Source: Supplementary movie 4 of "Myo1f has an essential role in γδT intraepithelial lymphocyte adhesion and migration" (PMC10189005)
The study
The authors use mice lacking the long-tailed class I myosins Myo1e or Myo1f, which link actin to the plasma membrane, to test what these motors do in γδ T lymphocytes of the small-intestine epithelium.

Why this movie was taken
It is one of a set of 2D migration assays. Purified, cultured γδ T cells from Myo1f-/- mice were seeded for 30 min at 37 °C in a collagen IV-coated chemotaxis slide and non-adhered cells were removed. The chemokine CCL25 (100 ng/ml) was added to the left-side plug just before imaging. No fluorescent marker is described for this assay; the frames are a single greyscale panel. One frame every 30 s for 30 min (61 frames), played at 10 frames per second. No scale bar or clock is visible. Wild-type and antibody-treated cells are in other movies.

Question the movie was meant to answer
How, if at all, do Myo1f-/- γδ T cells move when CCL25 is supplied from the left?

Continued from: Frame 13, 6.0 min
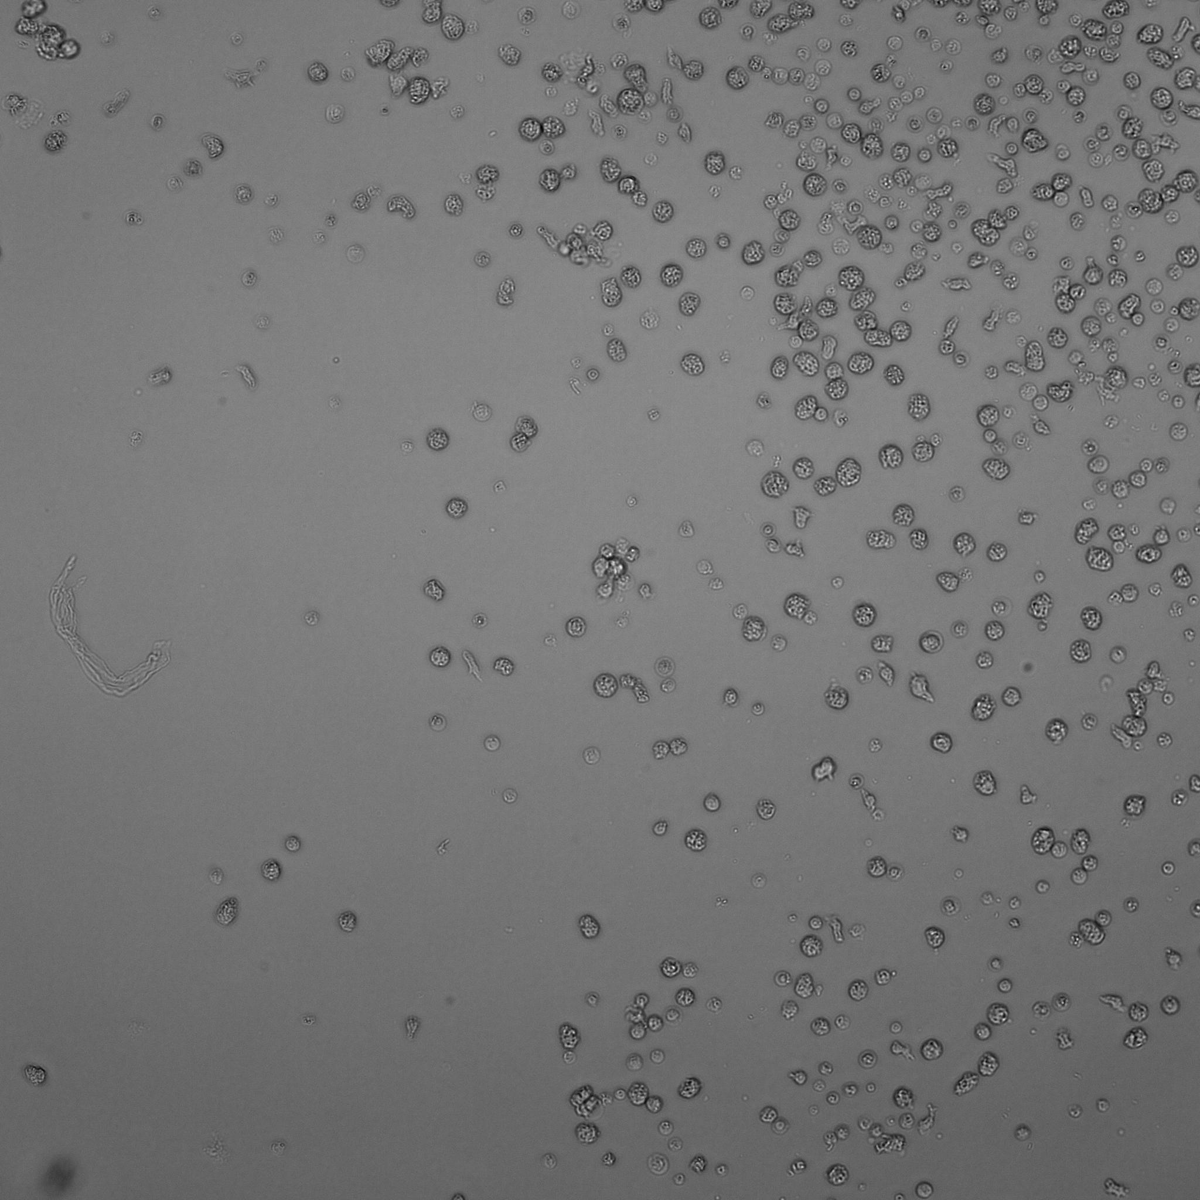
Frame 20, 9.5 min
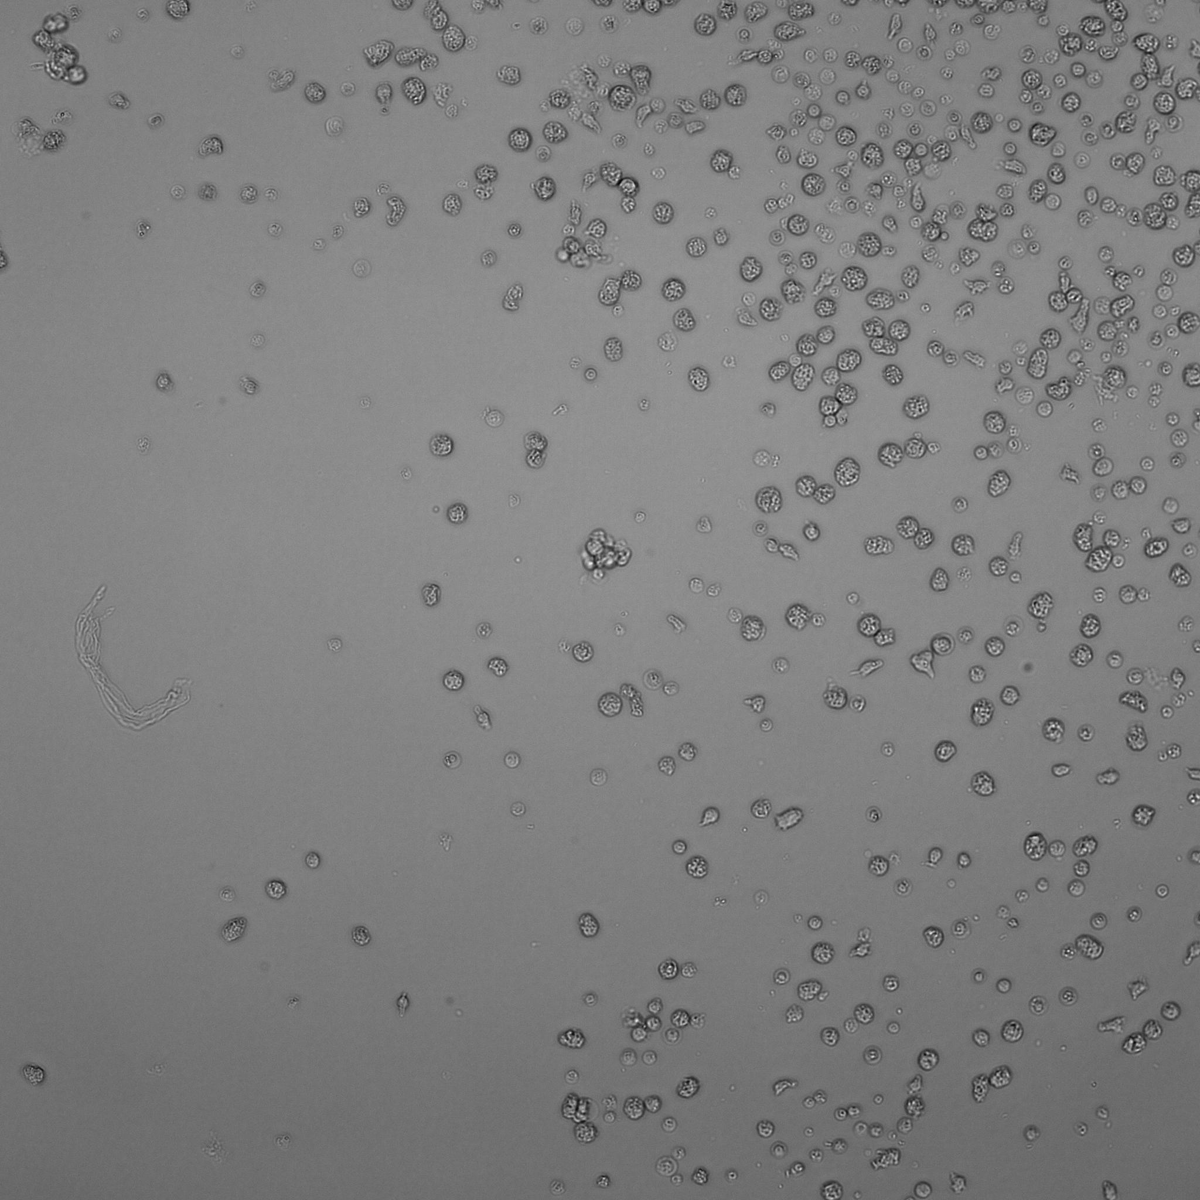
Myo1f-/- cells are still rebuilding their fronts and rears, and some now crawl against the drift, the clearest sign yet of self-powered, gripping motility. The sparse-side wedge-shaped cell first slides across the field with the drift, then from about 7.5 min turns back and recovers roughly a body length against the fibre's movement, so it ends almost where it began the interval. At the front of the dense region, a compact cell appears to advance about two body lengths obliquely toward CCL25 while lengthening. Integrin grip on collagen IV probably lets actin protrusion and contraction generate this traction without Myo1f.

These moves do not yet show attraction. The thin spindle travels mainly across the field, farther than nearby round cells, and two polarised cells nearer CCL25 contract almost in place. The single-tailed teardrop broadens into a three-cornered shape, so its single axis was temporary.

The fibre and many sparse-side round cells drift again, mainly across the field and slightly away from CCL25, while many large dense-region cells move less. The darker appearance at 8.0 and 9.0 min reverses with focus and does not indicate death.

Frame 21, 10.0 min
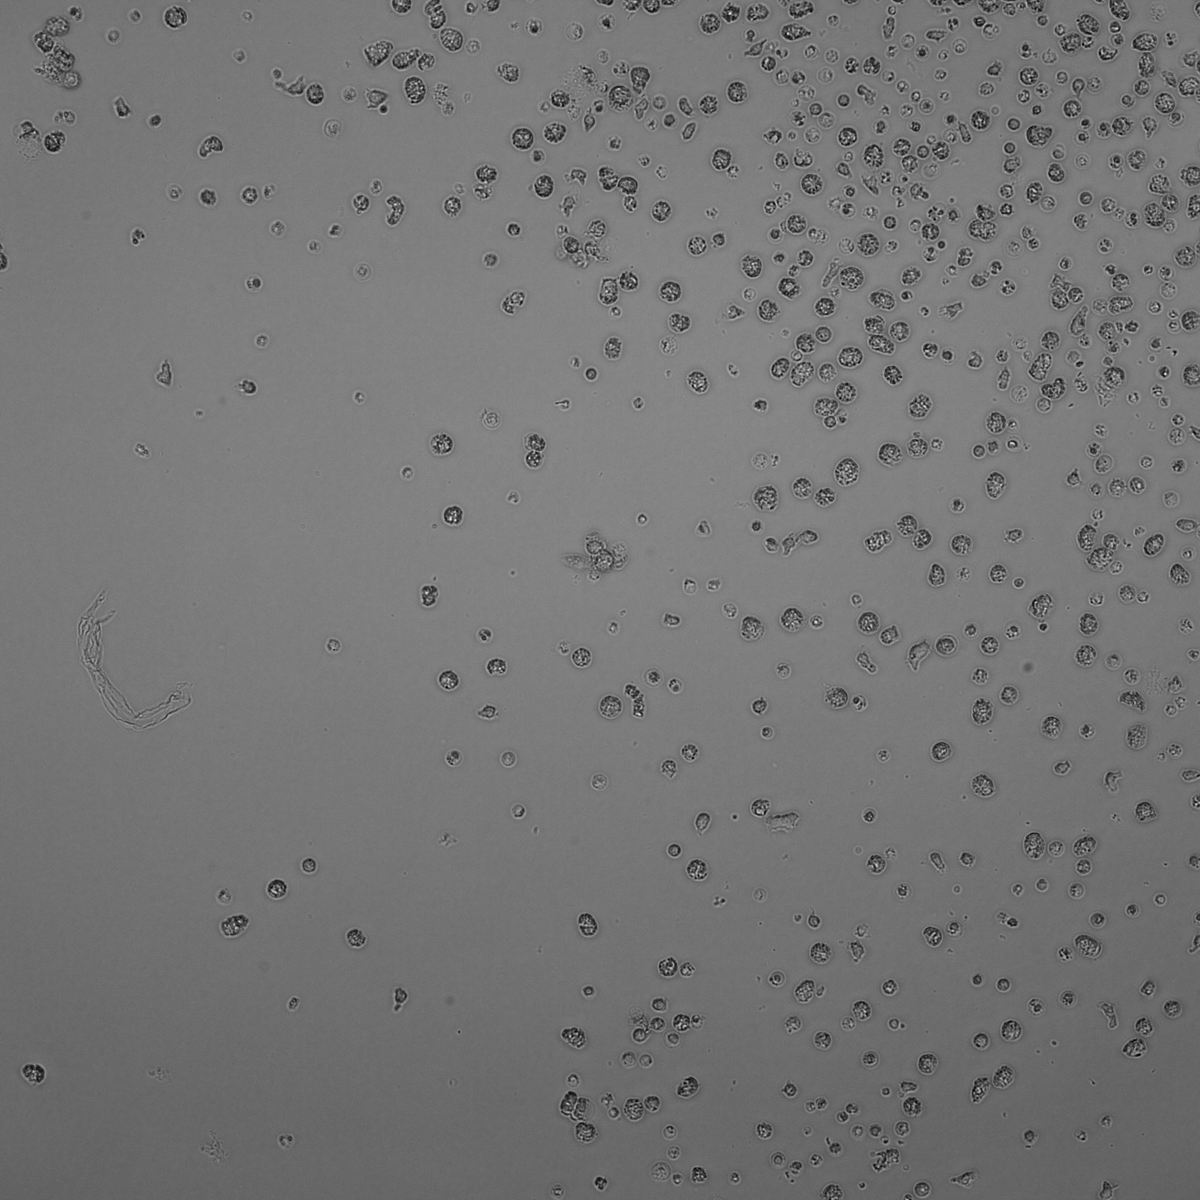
Myo1f-/- cells in contact with others are polarising too. The central clump now shows a tapered process on the CCL25 side. One member is probably protruding on newly gripped collagen IV while the rest hold it; the focus lay higher half a minute earlier and could have hidden the process, so when it extended is uncertain. The earlier curved arm from this clump withdrew within about a minute, so one extension in this direction is not yet evidence of chemoattraction.

Elsewhere the shape cycle goes on without a shared heading. At the front of the dense region the three-cornered cell narrows to a single long axis, suggesting one protrusion has again won, while its slender neighbour shortens and turns. Beside the row of large round cells, a spindle and its rounder neighbour lengthen into contact, forming one two-lobed outline. On the sparse side, one spindle condenses into a wedge and another cell lengthens.

The fibre barely moves, so flow has largely paused and these changes are the cells' own work. Sharper granules reflect refocusing.

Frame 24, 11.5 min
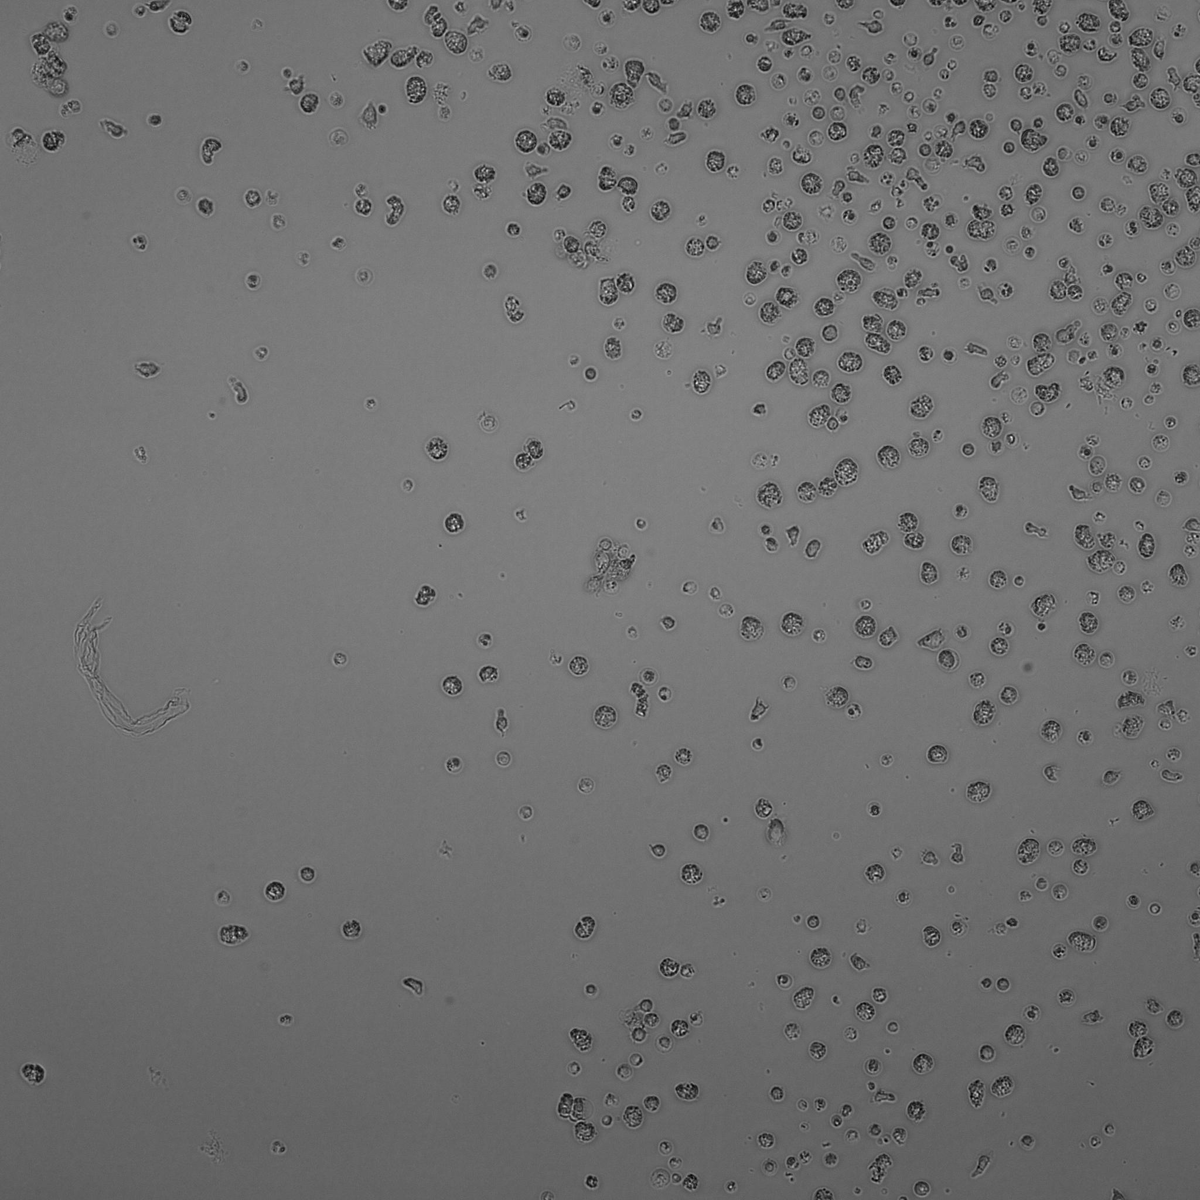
Protrusions from these Myo1f-/- cells remain short-lived. The central clump withdraws the process it aimed toward CCL25 by 10.5 min, then spreads across the field with a lobe on another side, so that first extension was not sustained steering. Its members probably compete as each grips and releases collagen IV.

Single cells crawl both ways. In the dense region, a slender cell fans out beside a large round one, re-forms a spindle by 11.0 min and slips roughly a body length away from CCL25. A triangular cell nearer the front instead lengthens and edges toward CCL25, as does the sparse-side wedge, now elongated along that heading. The fibre hardly moves, so these displacements are probably active crawling. A long cell beside a stationary round partner contracts within 30 s and then elongates across its old axis.

The touching pair beside the row of large round cells comes apart into a wedge and an oval, so contact between motile cells can be as brief as their protrusions.

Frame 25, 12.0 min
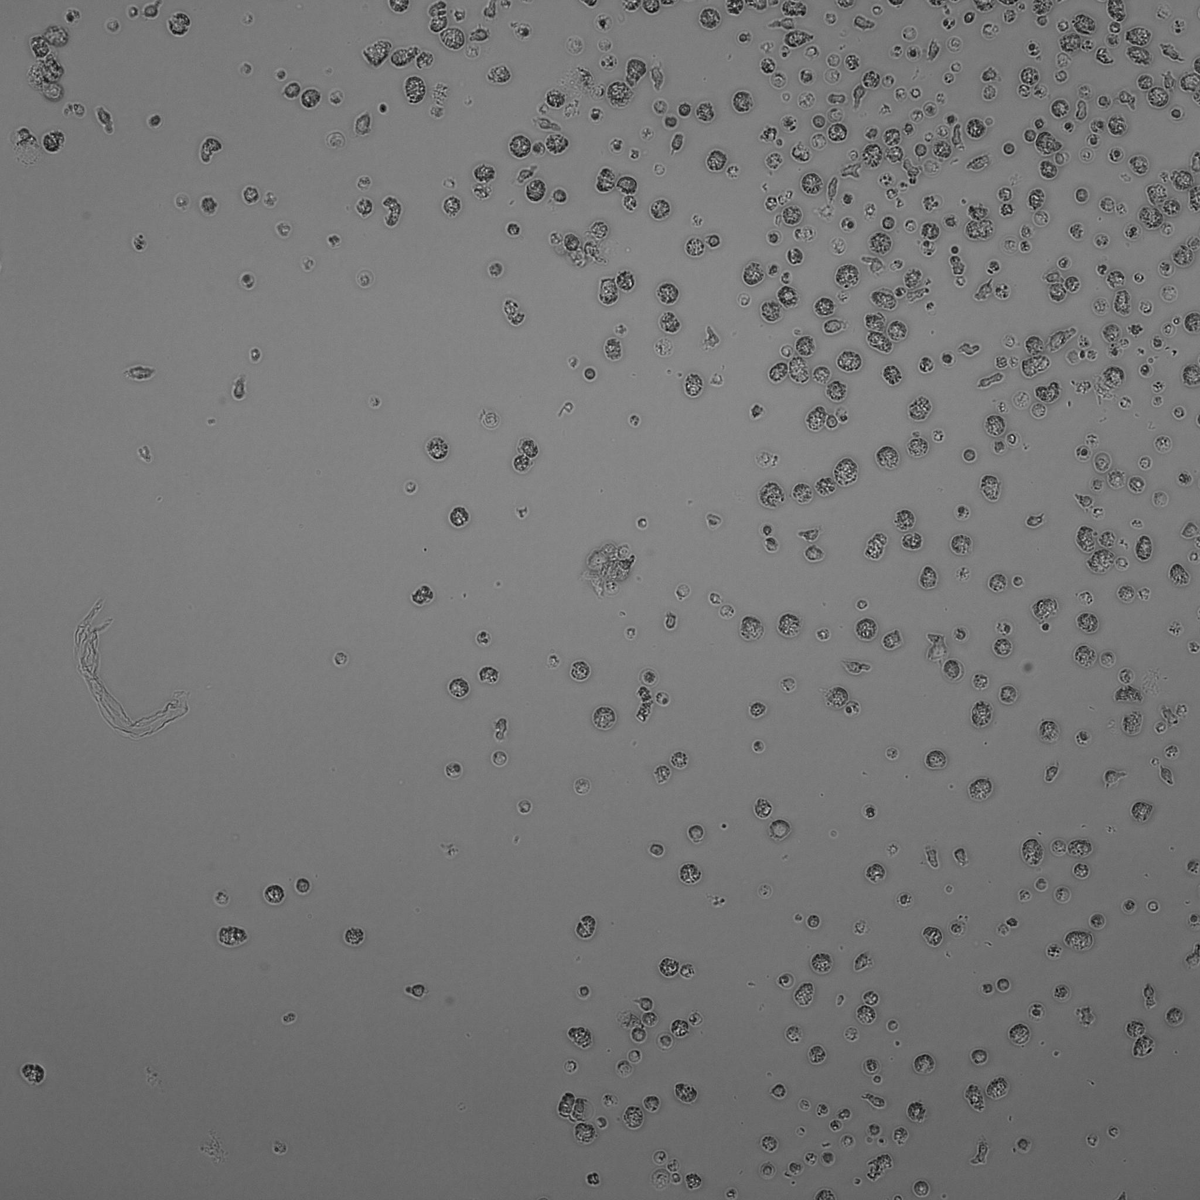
The motile Myo1f-/- cells are still losing and rebuilding their axes, so the previous moves toward CCL25 do not all persist. Near the front of the dense region, the triangular cell that had lengthened toward the chemokine pulls that end in and turns across the field, its outline now tall and tapered. Rac-driven actin has probably opened a new front while contraction clears the old one.

Other cells sit at opposite points in this cycle. A waisted cell condenses into a short oval, and the bent sparse-side cell farther from CCL25's inlet rounds up with a small projection. Meanwhile a spindle lengthens beside a large round cell, and a slender neighbour fans out. A small teardrop flattens into a broad triangle and draws level with an oval cell, shifting away from CCL25.

The central clump gathers its lobes into a rounder, thin-edged outline. The fibre is nearly still, so drift explains little here. Headings remain mixed.

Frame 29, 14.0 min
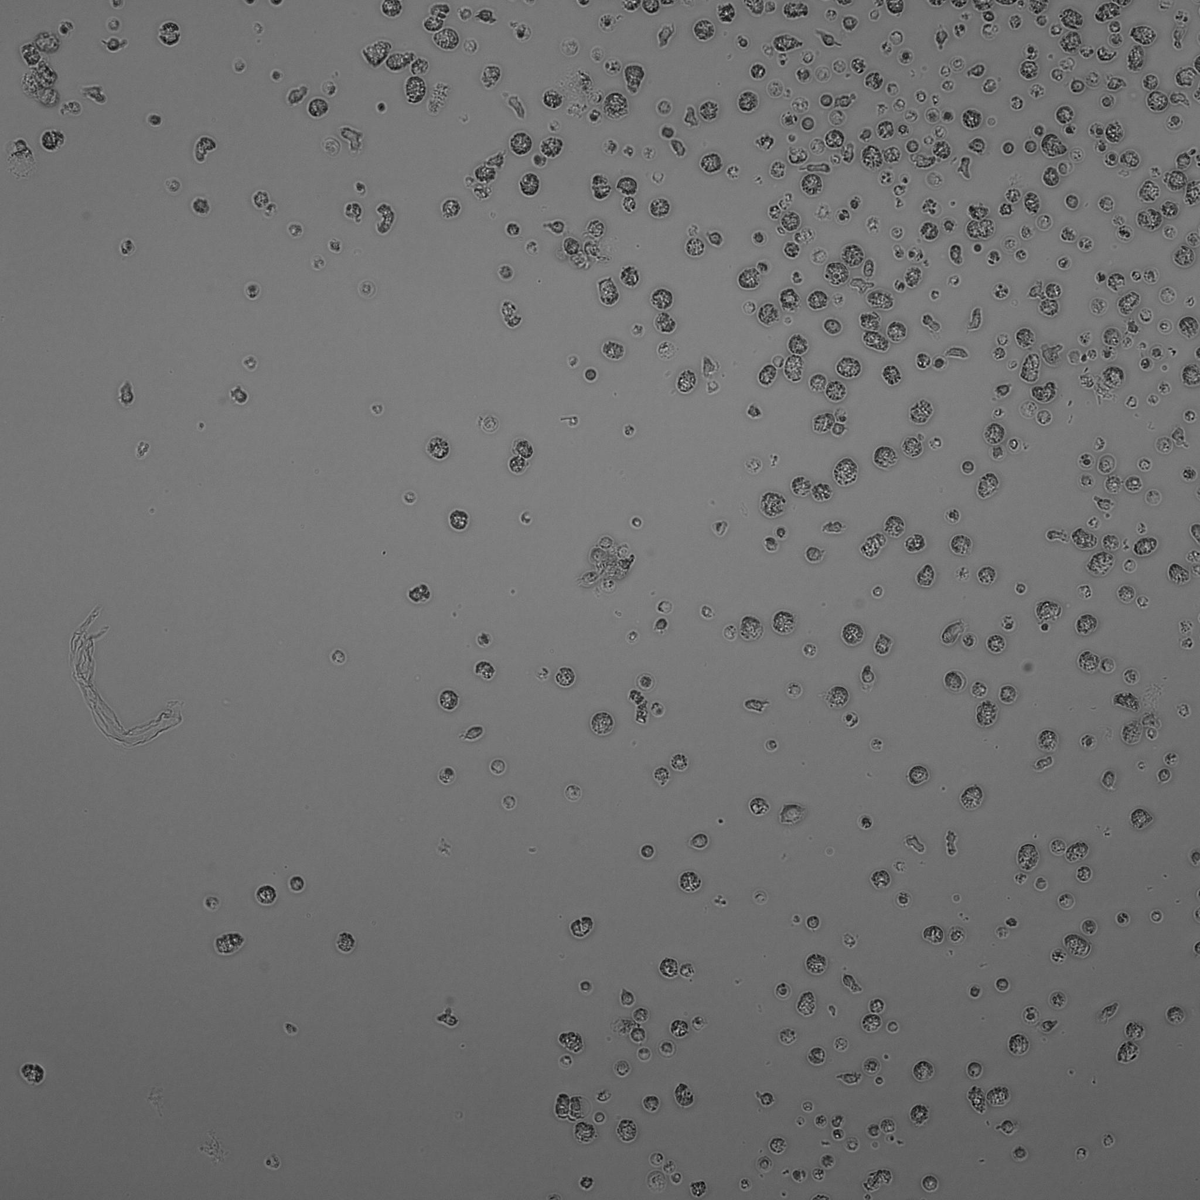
Myo1f-/- cells again crawl in opposing directions, and single trajectories now exceed passive transport. On the sparse side, a small cell goes about two body lengths away from CCL25, while a peanut-shaped cell becomes a teardrop and moves roughly a body length toward it as its nearest round neighbour barely shifts. The fibre and several round cells now slip slightly toward CCL25, reversing the earlier drift, so small displacements that way do not indicate attraction.

In the dense region, a teardrop stretches into a spindle and reaches a large-cell cluster, heading away from CCL25. A long cell beside large round ones branches, broadens and then compacts, probably as rival actin-driven fronts compete before contraction resolves them. Nearer the front, the cell beside a stationary round partner, round at 12.0 min, is lens-shaped again by 14.0 min. It has alternated between long and round forms before, so its round outline was a phase in an active cell's cycle rather than quiescence.

The central clump loosens again, with a lobe toward the CCL25 side; its earlier extensions there were withdrawn, so persistence must be tested.

